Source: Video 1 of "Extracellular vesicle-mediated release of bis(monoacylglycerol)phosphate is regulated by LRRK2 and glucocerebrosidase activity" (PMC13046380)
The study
The authors use mouse embryonic fibroblasts and human skin fibroblasts to ask whether the Parkinson's-linked kinase LRRK2 and the lysosomal enzyme GCase affect BMP and its release from cells in extracellular vesicles.

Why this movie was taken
It belongs to the live imaging of endolysosome exocytosis in human cells. It shows skin fibroblast material from a Parkinson's patient carrying the G2019S LRRK2 mutation, treated with vehicle (DMSO); a companion movie shows treatment with the LRRK2 inhibitor MLi-2. Cells stably express CD63-pHluorin, a pH-sensitive green fluorescent tag on the endolysosomal protein CD63, dim in acidic compartments and bright at neutral pH. Single greyscale panel, TIRF microscopy (only fluorescence close to the coverslip is seen), 37°C, 0.3 s per frame. The printed clock runs from 00:00 to 02:41, apparently min:s. Scale bar 10 µm. White circles are added by the authors to mark events they scored.

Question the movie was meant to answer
Do CD63-positive compartments fuse with the plasma membrane in this vehicle-treated cell, and if so where and how often?

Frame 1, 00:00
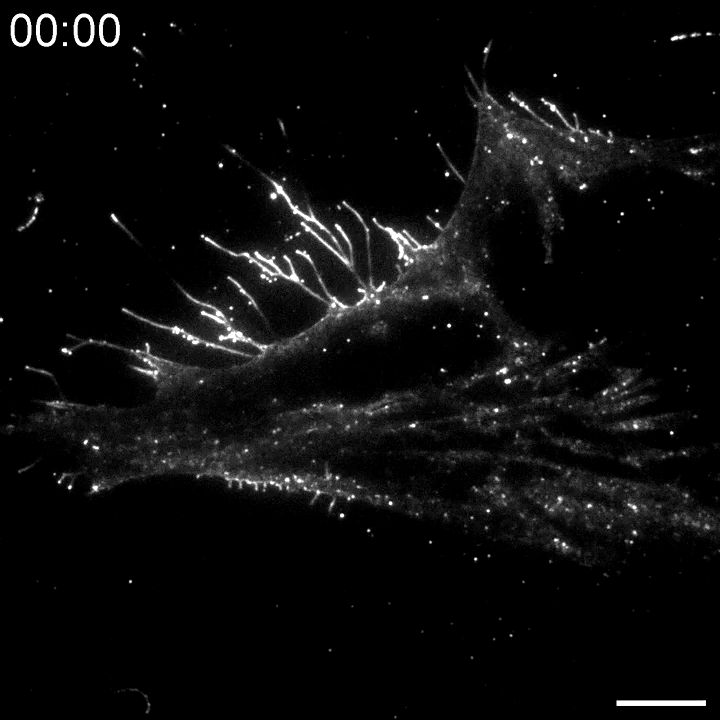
The system is the late endosome/multivesicular body of a patient skin fibroblast, which can either mature toward lysosomal degradation or dock and fuse with the plasma membrane, releasing its intralumenal vesicles as exosomes. CD63 sits in the membranes of these compartments, with pHluorin facing the lumen. Acid quenches the tag, so most intact endolysosomes should be invisible; fusion opens the lumen to neutral medium and should produce a sudden local flash at the ventral surface. G2019S raises LRRK2 kinase activity, and in other work LRRK2 phosphorylates Rab GTPases that control endolysosomal traffic. With only vehicle present, that activity is uninhibited here, and the movie asks whether and where such fusions occur.

At the start, CD63 is already on the cell surface: a faint haze marks membrane near the glass, and branched, beaded processes, probably retraction fibres, shine along the concave edge. The dark central region is probably membrane arched beyond TIRF reach, so most fusion there would be missed, although a few sharp CD63 puncta inside it show that some compartments or attached vesicles do lie near the glass. Bright puncta dot the ventral surface and fibres, and others lie on the glass beyond the cell, probably shed vesicles or membrane remnants. One frame cannot separate fresh fusions from neutral endosomes or attached vesicles, and no event is marked yet.

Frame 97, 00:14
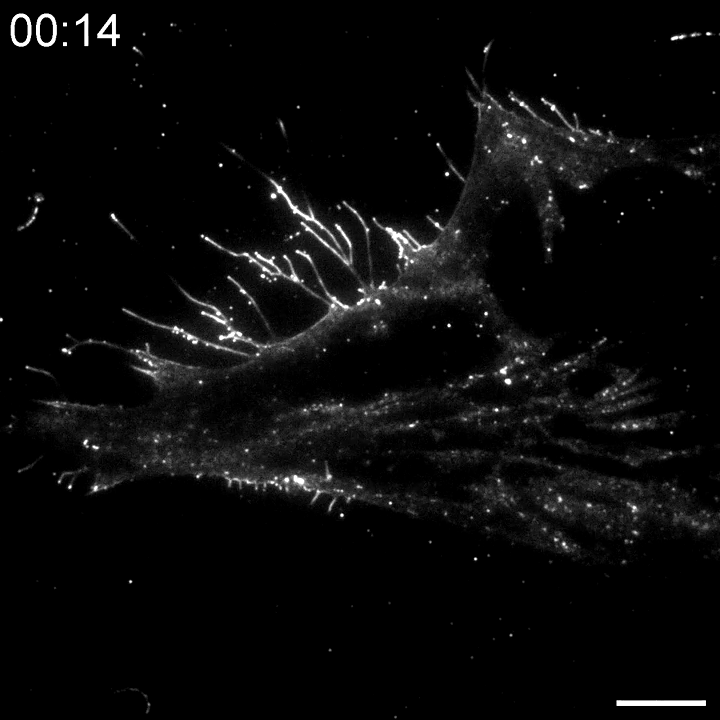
At least one CD63-positive compartment probably fused with the plasma membrane in this interval. At 00:07, near the outer end of the spread, ridged side, a CD63 spot the authors circled jumps from a dim baseline to full brightness within one 0.3 s frame. It falls to half in about 1.5 s and is close to baseline by 00:10, while the membrane around it brightens over roughly half a micrometre. That abrupt rise fits a pore opening and unquenching lumenal pHluorin, and the halo favours CD63 then spreading into the surface membrane over the compartment simply leaving the glass. Loss on released vesicles or re-acidification could add to the decay.

Along the lower margin, a cluster of CD63 puncta creeps up and then steps brighter within a single frame at 00:14. So sudden a step resembles fusion beside an existing pool as much as gathering of neutral endosomes, yet it is uncircled. A small spot in the tongue below the upper lobe also lights up in one frame at 00:14, uncircled too, so the marks probably do not capture every candidate.

The fibres and most other puncta stay put, supporting the view that most bright spots are persistent CD63 pools, with fusion sparse.

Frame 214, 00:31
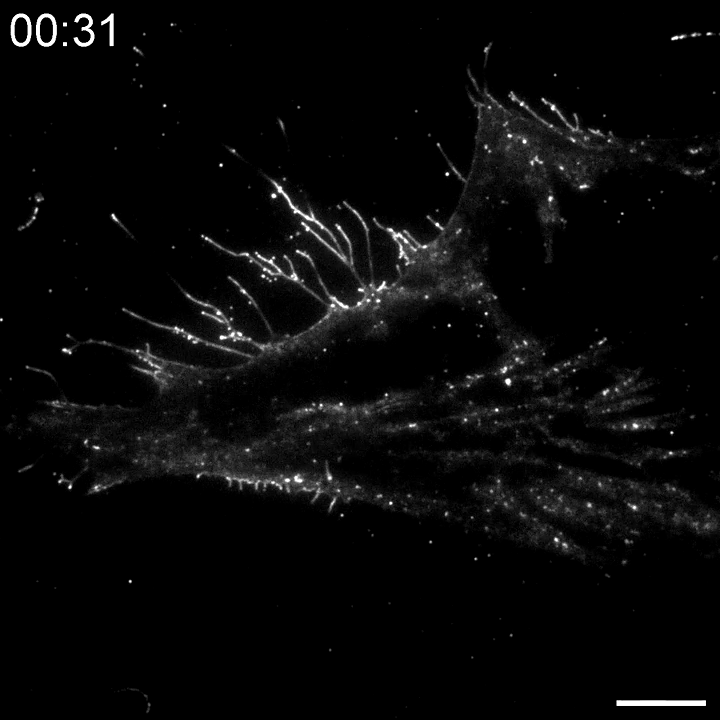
The cell probably completes a second scored fusion, again on its spread, ridged side. At the site the authors circle from 00:18 to 00:20, CD63 flashes at 00:19, falls to half within one 0.3 s frame, and leaves a faint broader glow that fades over a few seconds, as expected of a small compartment whose CD63 spreads quickly. Two marks on this side hint that compartments reach the membrane where the cell lies flat, but TIRF also sees this thin region best.

The marks do not include every similar flash. Among the ridges at 00:22, an uncircled CD63 spot appears within one frame, brighter than the scored one, and fades over about a second in place with a halo, much like the 00:07 event. In the upper lobe, another appears at 00:16 and stays bright for seconds, which fits fusion with retained vesicles or a neutral endosome arriving.

A flash of about a second flares beside the lower-margin CD63 cluster at 00:16. The cluster then loosens and fades by 00:31, more than general bleaching explains but without losing all its gain. CD63 spreading or being taken up and re-acidified fits, as do neutral endosomes parting.

The fibres keep their branching, and the vesicle-like spots on the glass hardly move, as expected of attached membrane already exposed to neutral medium.

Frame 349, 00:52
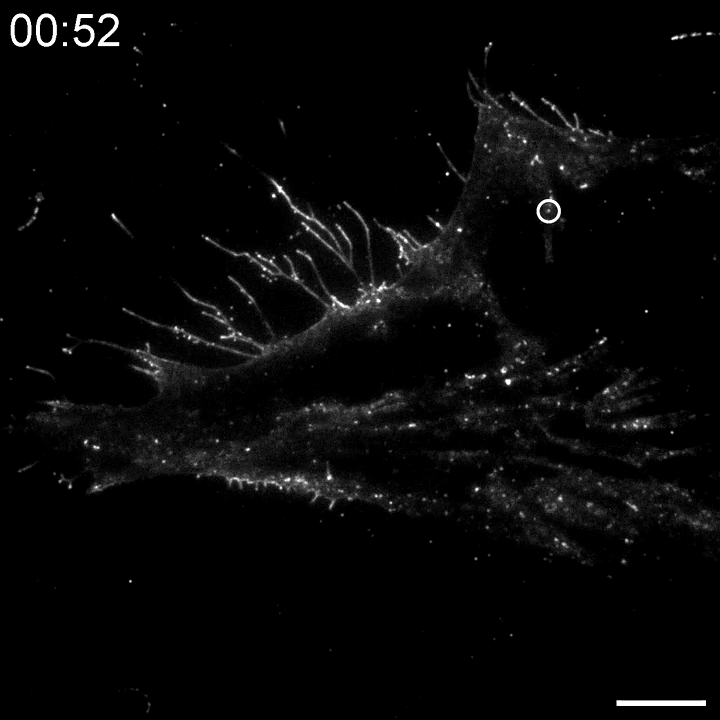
The cell probably continues exocytosis, with four more sites scored and spread more widely than before. The mark near the tapered end at 00:35 holds only a weak flicker. The one among the ridges is a sharp flash at 00:37, half gone within a frame. At 00:40, just inside the dark central region, a tiny CD63 spot appears and vanishes within about a second beside a steady punctum, so fusion can be seen there where membrane comes near the glass. Compartments seem able to reach the membrane wherever it lies close, which weakens the earlier hint that fusion favours the ridged side.

In the narrow tongue below the upper lobe, a CD63 spot jumps up at 00:47, gains a faint halo and takes about 4 s to halve. That fits fusion with slow release or vesicles held at the site; in HeLa cells, CD63 fusion signals can last far longer, probably because exosomes stick to the cell or glass (PMC5839777). The surrounding tongue also dims, perhaps because it lifts from the glass.

On the neck leading to the upper lobe, an equally abrupt, uncircled flash appears at 00:35 and decays over several seconds, so scoring probably misses some candidates.

The lower-margin CD63 cluster fades until about 00:41, then partly recovers, with a one-frame brightening at 00:51. The fibres hold their pattern.

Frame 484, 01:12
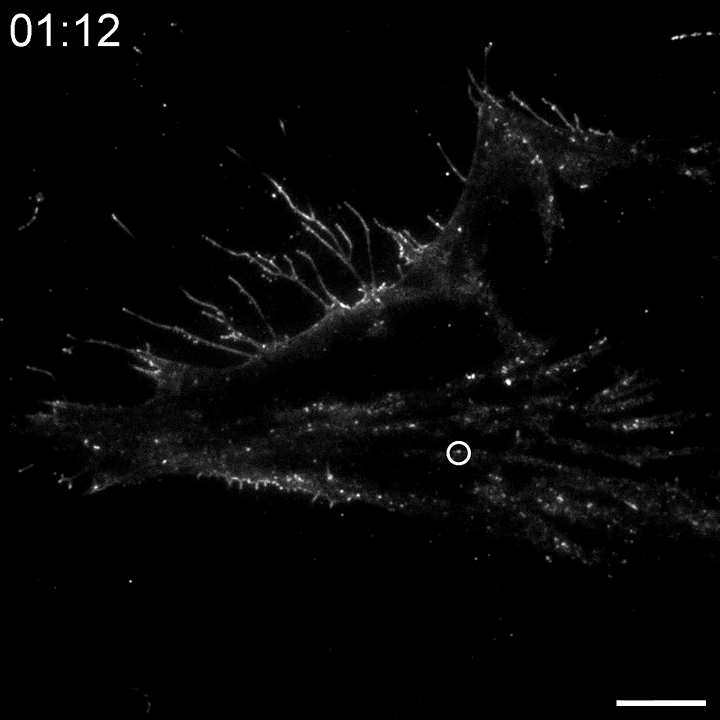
The cell probably keeps fusing CD63 compartments with its surface at a low rate, with two more sites scored, both back among the ridges of the spread side. From 01:03 to 01:06 the authors mark a CD63 punctum toward the outer ridges that was already there and only flickers, so this call rests on their scoring. The same spot flashes much more clearly at 01:10, uncircled, and is back to baseline within a second, which could be a second compartment fusing there or a neutral one bobbing toward the glass. At 01:12 they mark a distinct flash farther in, in a dim stretch between ridges; it halves in about 0.6 s, as expected if a newly opened compartment quickly loses its CD63 to the surface. Another uncircled flash of the same kind appears among the ridges at 01:11. Eight marked sites over about 70 s suggest isolated fusions rather than a burst, though uncircled flashes make that a probable undercount.

The tongue below the upper lobe is bright again by 00:55 and forms a grainy band joined to the lobe by 01:12. Its earlier dimming was therefore temporary, favouring membrane lifting and resettling on the glass over lasting departure of endosomes. CD63 delivered by the scored fusion there might add to it.

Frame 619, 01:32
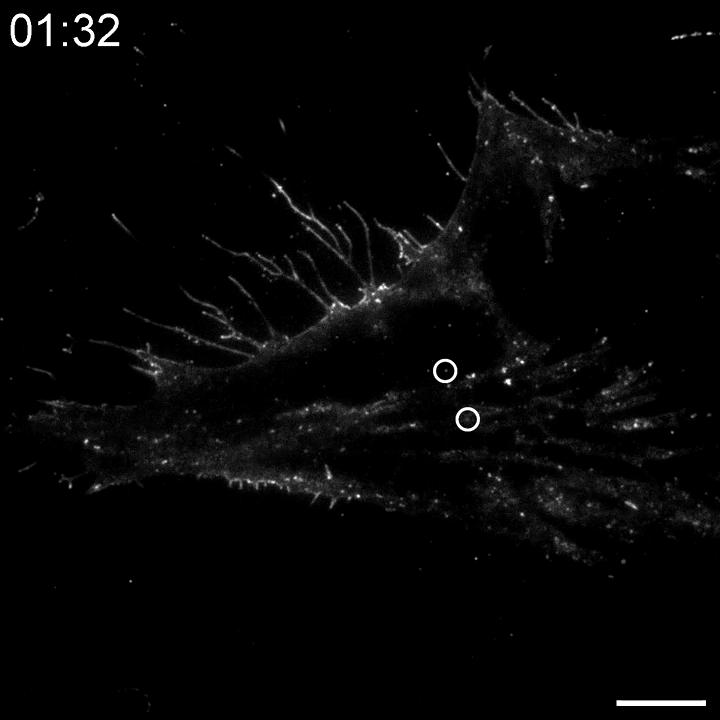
The cell probably keeps fusing CD63 compartments with its surface, with four more sites scored, perhaps slightly faster than before, though counts are too small to show a real rate change. The flash marked at 01:12 is gone within about a second, as expected if unquenched CD63 spreads or leaves.

The new marks are weaker evidence. At 01:21 a long-standing CD63 punctum on a ridge, which had been dimming, merely regains its earlier brightness, which fits movement of a neutral compartment better than a new fusion. The call at 01:25 barely exceeds its site's own flicker. From 01:32, a site among the ridges brightens modestly over a weaker existing punctum.

The fourth, inside the dark central region, brightens over a few seconds and peaks at 01:30. A CD63 punctum had sat at this spot earlier and dimmed around 01:10, so a vesicle or neutral compartment moving nearer the glass explains it at least as well as fusion.

The clearest flash of this interval is uncircled: on the neck at 01:20, CD63 lights up within two frames, spreads a halo and halves in under a second, close to the site of the 00:35 flash. The neck may favour repeated fusion.

The tongue narrows and separates from the upper lobe again, further favouring reversible membrane lifting.

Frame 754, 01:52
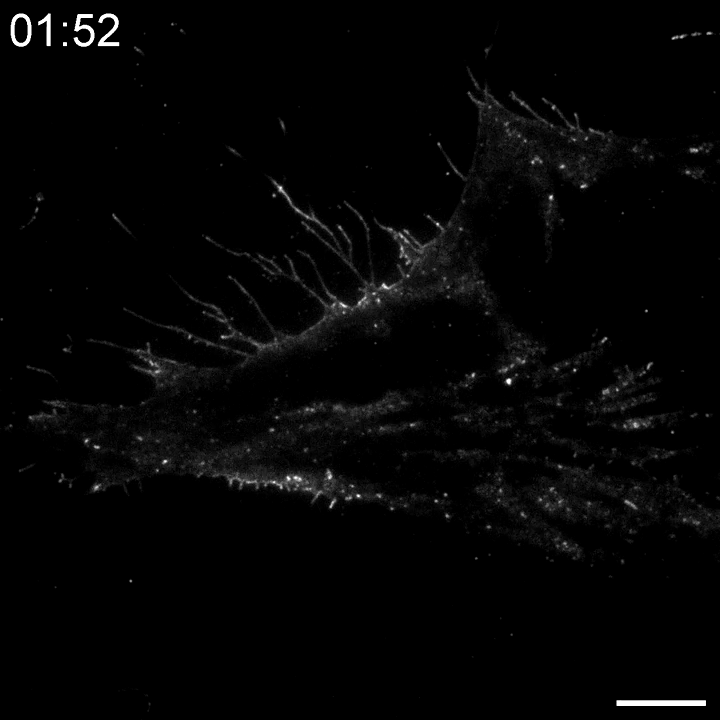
The cell probably fuses another CD63 compartment with its surface, then enters a stretch without scored events. The site among the ridges marked earlier still holds a small spot at 01:36, as expected if vesicles or CD63 linger briefly. From 01:36 the authors mark two new sites. The one toward the outer ridges is a clear flash at 01:37 that broadens and halves in about 1.2 s, fitting pore opening and spread. The other, between ridges, is an existing punctum that brightens slightly and then disappears by 01:41; fusion followed by loss of CD63 fits, but so does a neutral compartment leaving the glass.

No mark appears after 01:40, so the faster pace suggested earlier was not sustained, and chance spacing could explain both. Exocytosis may not have paused: at 01:40 an uncircled spot toward the outer ridges appears within one frame and fades over a second or two.

The spot scored in the dark central region dims but stays in place, so an attached vesicle or neutral compartment remains at least as likely there as fusion.

The lower-margin CD63 cluster brightens within about a second at 01:45 to 01:46, without a mark, and stays bright. Recurrent, sudden gains at one edge fit uncounted fusion beside a persistent pool or membrane settling closer to the glass. The compact bright punctum near the ridge bases persists, unlike the scored flashes.

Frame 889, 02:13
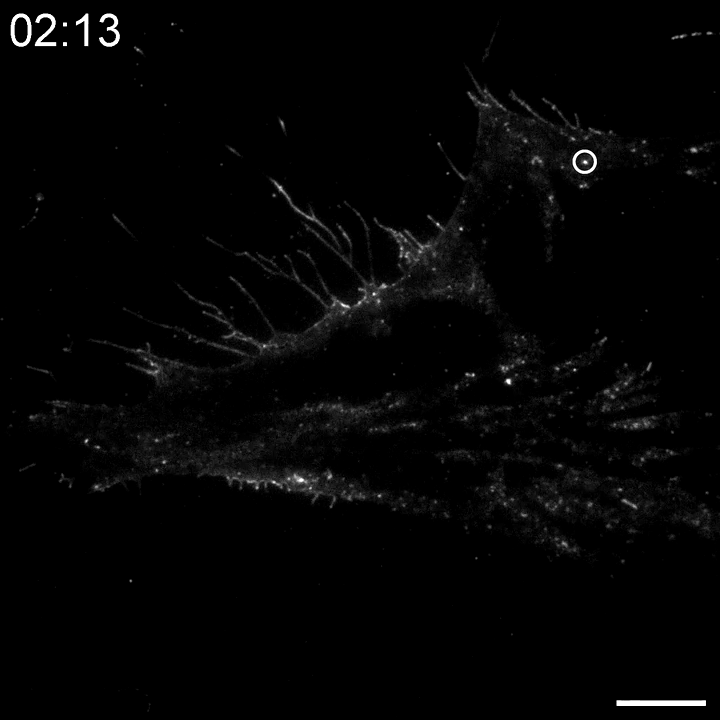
The cell probably resumes scored exocytosis after about 25 s without a mark, with three more CD63 compartments scored. On the narrow neck leading to the upper lobe, the site marked from 02:06 gives a sharp flash at 02:07, half gone in about 0.6 s with a brief halo. It lies within about 1.5 µm of uncircled flashes at 00:35 and 01:20, so this small stretch of neck may be a preferred fusion site, though three events could still fall together by chance. The second mark of 02:06, in the cell body between the dark central region and the lower margin, is only a small rise on a flickering site that brightens as much again, unmarked, at 02:11; that call rests on the authors' scoring.

The clearest event is in the upper lobe: at 02:12 a CD63 punctum springs from near background to full brightness within one frame and gains a surrounding halo, as expected if a fusion pore rapidly unquenches lumenal pHluorin. These sites further weaken any preference for the ridged side.

In the tongue, an unmarked bright punctum held until 02:06 fades by 02:09, so persistent-looking CD63 pools can also disperse, re-acidify or leave the glass. The lower-margin cluster steps brighter within one frame at 02:12, without a mark, again too abruptly for slow gathering alone.

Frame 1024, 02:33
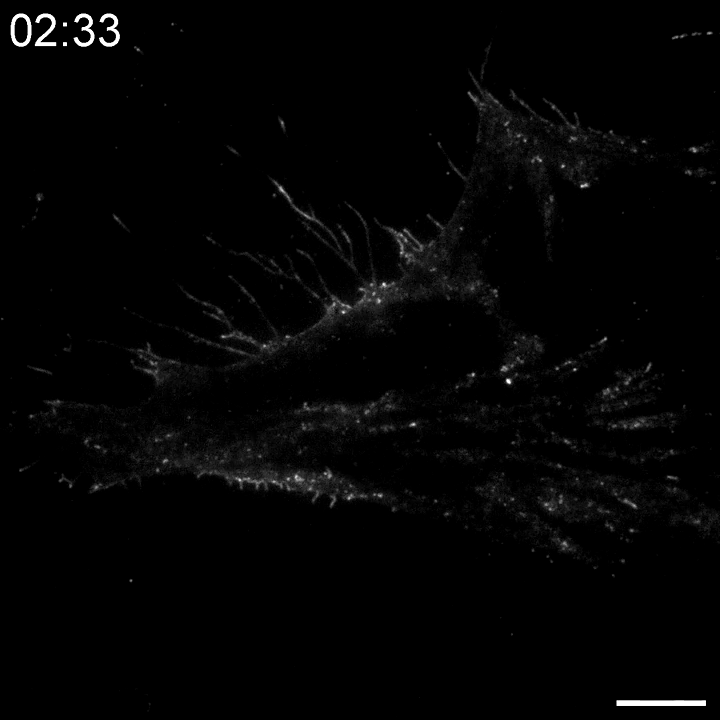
The cell probably continues isolated exocytosis, and the fusion scored in the upper lobe now shows its decay. Its CD63 punctum halves in about 2 s and is only a faint trace by 02:16, while the halo around it fades more slowly. That fits unquenched CD63 spreading through the surface membrane better than a compartment leaving the glass, although released vesicles or re-acidification may contribute.

Three new marks appear. At 02:16, one just inside the fibre-bearing concave edge circles a punctum that was already there and barely changes. Another, between ridges, falls on the very spot scored at 01:32, where a small CD63 punctum brightens modestly again. Repeated fusion at one site is possible, but so is a single neutral compartment bobbing in the TIRF field. The third, toward the outer ridges, flashes for a frame at 02:29 to 02:30. Twenty marks over about 150 s suggest sparse, scattered fusion, and this cell alone cannot show LRRK2's contribution.

Beside an existing punctum at the fibre bases, CD63 flares within one frame at 02:20 and fades over seconds, uncircled; fusion fits as well as local regrouping. The lower-margin cluster gains another abrupt step near 02:22, then loosens slowly by 02:33. The compact punctum near the ridge bases still persists.

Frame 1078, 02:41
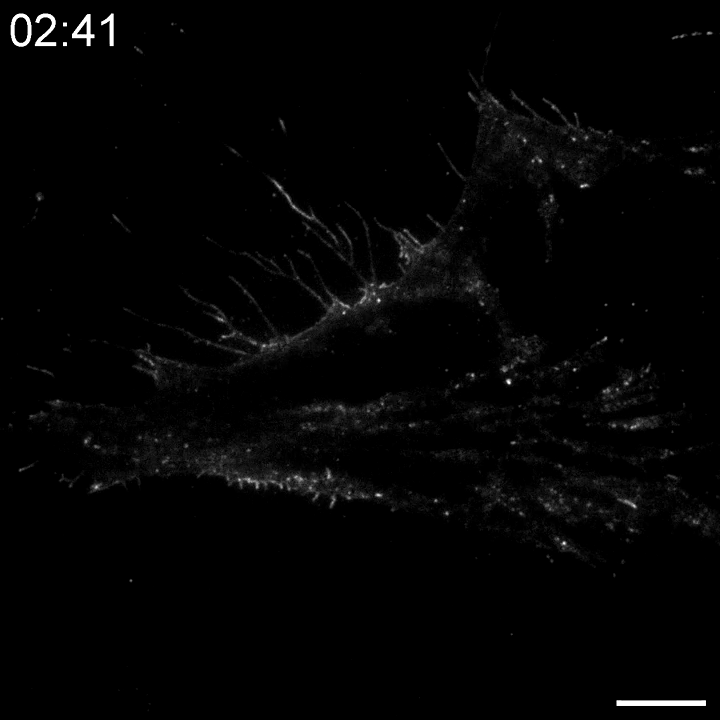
The cell probably fuses one more scored CD63 compartment with its surface before the movie ends. The site between ridges that the authors mark from 02:35 to 02:37 flashes at 02:36, rising within one frame from a dim background and halving in about 0.6 s. The flash is small but clear, as expected of a compartment that opens and quickly loses its CD63 to the surface membrane.

At 02:38 to 02:39 a stronger, uncircled CD63 flash appears in the cell body just inside the lower margin. It rises within a single frame where nothing comparable stood, halves in about 0.6 s without moving sideways, and leaves a wider, weaker glow. That is the pattern expected of pore opening followed by spread, and more convincing than several scored sites; a neutral endosome briefly touching down remains possible. Puncta at the fibre bases flicker without a clear trend.

The fibres and the compact punctum near the ridge bases persist. In all, 21 marks in 161 s support sparse, scattered exocytosis under vehicle, and the uncircled flashes suggest the true number could be higher. Whether LRRK2 activity sets that rate needs comparison with MLi-2 across many cells.

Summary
CD63 marks late endosomes and multivesicular bodies, which can mature toward degradation or fuse with the plasma membrane and release vesicles. Acid quenches lumenal pHluorin, so pore opening should give a local flash, which ends as CD63 spreads, leaves on vesicles or is re-acidified.

In this G2019S fibroblast under vehicle, the authors marked 21 brief, scattered events from 00:07 to 02:37. The first two lay on the spread, ridged side. Later ones also lay near the tapered end (00:35), inside the dark central region (00:40, 01:30), on the tongue (00:47), and in the neck (02:07) and upper lobe (02:12). No mark appears between 01:41 and 02:05.

Meanwhile the cell kept a larger CD63 pool at its surface and on probable retraction fibres. A CD63 cluster at the lower margin repeatedly brightened, often in abrupt steps (00:14, 00:51, 01:46, 02:12), and loosened, without marks. Overall dimming suggests bleaching.

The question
CD63 compartments probably do fuse with the plasma membrane here. About ten marked sites flash sharply (00:07, 00:19, 00:37, 00:40, 00:47, 01:12, 01:37, 02:07, 02:12, 02:36), rising within one or two 0.3 s frames and halving in 0.3 to 4 s. The strongest gain a halo, as expected if CD63 spreads in the membrane. About six others hardly exceed their site's own flicker and rest on the authors' circles. These signals are much shorter than the 107 s average reported in HeLa cells, where released exosomes often stay attached (PMC5839777).

The marks, roughly eight per minute, are spread over the ventral surface, with many among the ridges, where TIRF sees well. Similar uncircled flashes occur, for example at 00:22, 00:35, 01:20 and 02:39, so the scoring may undercount; membrane beyond TIRF reach goes unseen. Neutral endosomes arriving at the glass remain an alternative. The companion MLi-2 movie, of equal length, carries six marks. That direction fits LRRK2 activity promoting exocytosis, but one differently shaped cell per condition cannot establish it.

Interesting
1. The lower margin and the neck may be uncounted fusion sites. The margin cluster brightens in one-frame steps that fade over seconds, and the neck flashes three times within about 1.5 µm (00:35, 01:20, 02:07), only the last one circled. I am fairly sure of the abruptness, not the cause; membrane resettling or neutral endosomes could contribute. A second, pH-insensitive tag on CD63 would tell arrival from unquenching.

2. The probable retraction fibres and the remnants on the glass lose about 90% of their signal, the cell body and lobe closer to 60 to 80%. Bleaching of a fixed, unreplenished CD63 pool could explain this, while traffic may refill the cell surface; CD63 leaving the fibres is an alternative. Local photobleaching of fibre and cell surface would compare their recovery, and TSPAN4 would test for migrasomes.

3. The compact punctum near the ridge bases stays bright at 02:41. It saturates the display throughout and its saturated core shrinks, so it probably dims too, unseen. It could be a neutral compartment, a clustered surface pool or a replenished site. I am confident it persists, but not what it is. A brief acid wash should quench surface-exposed CD63.

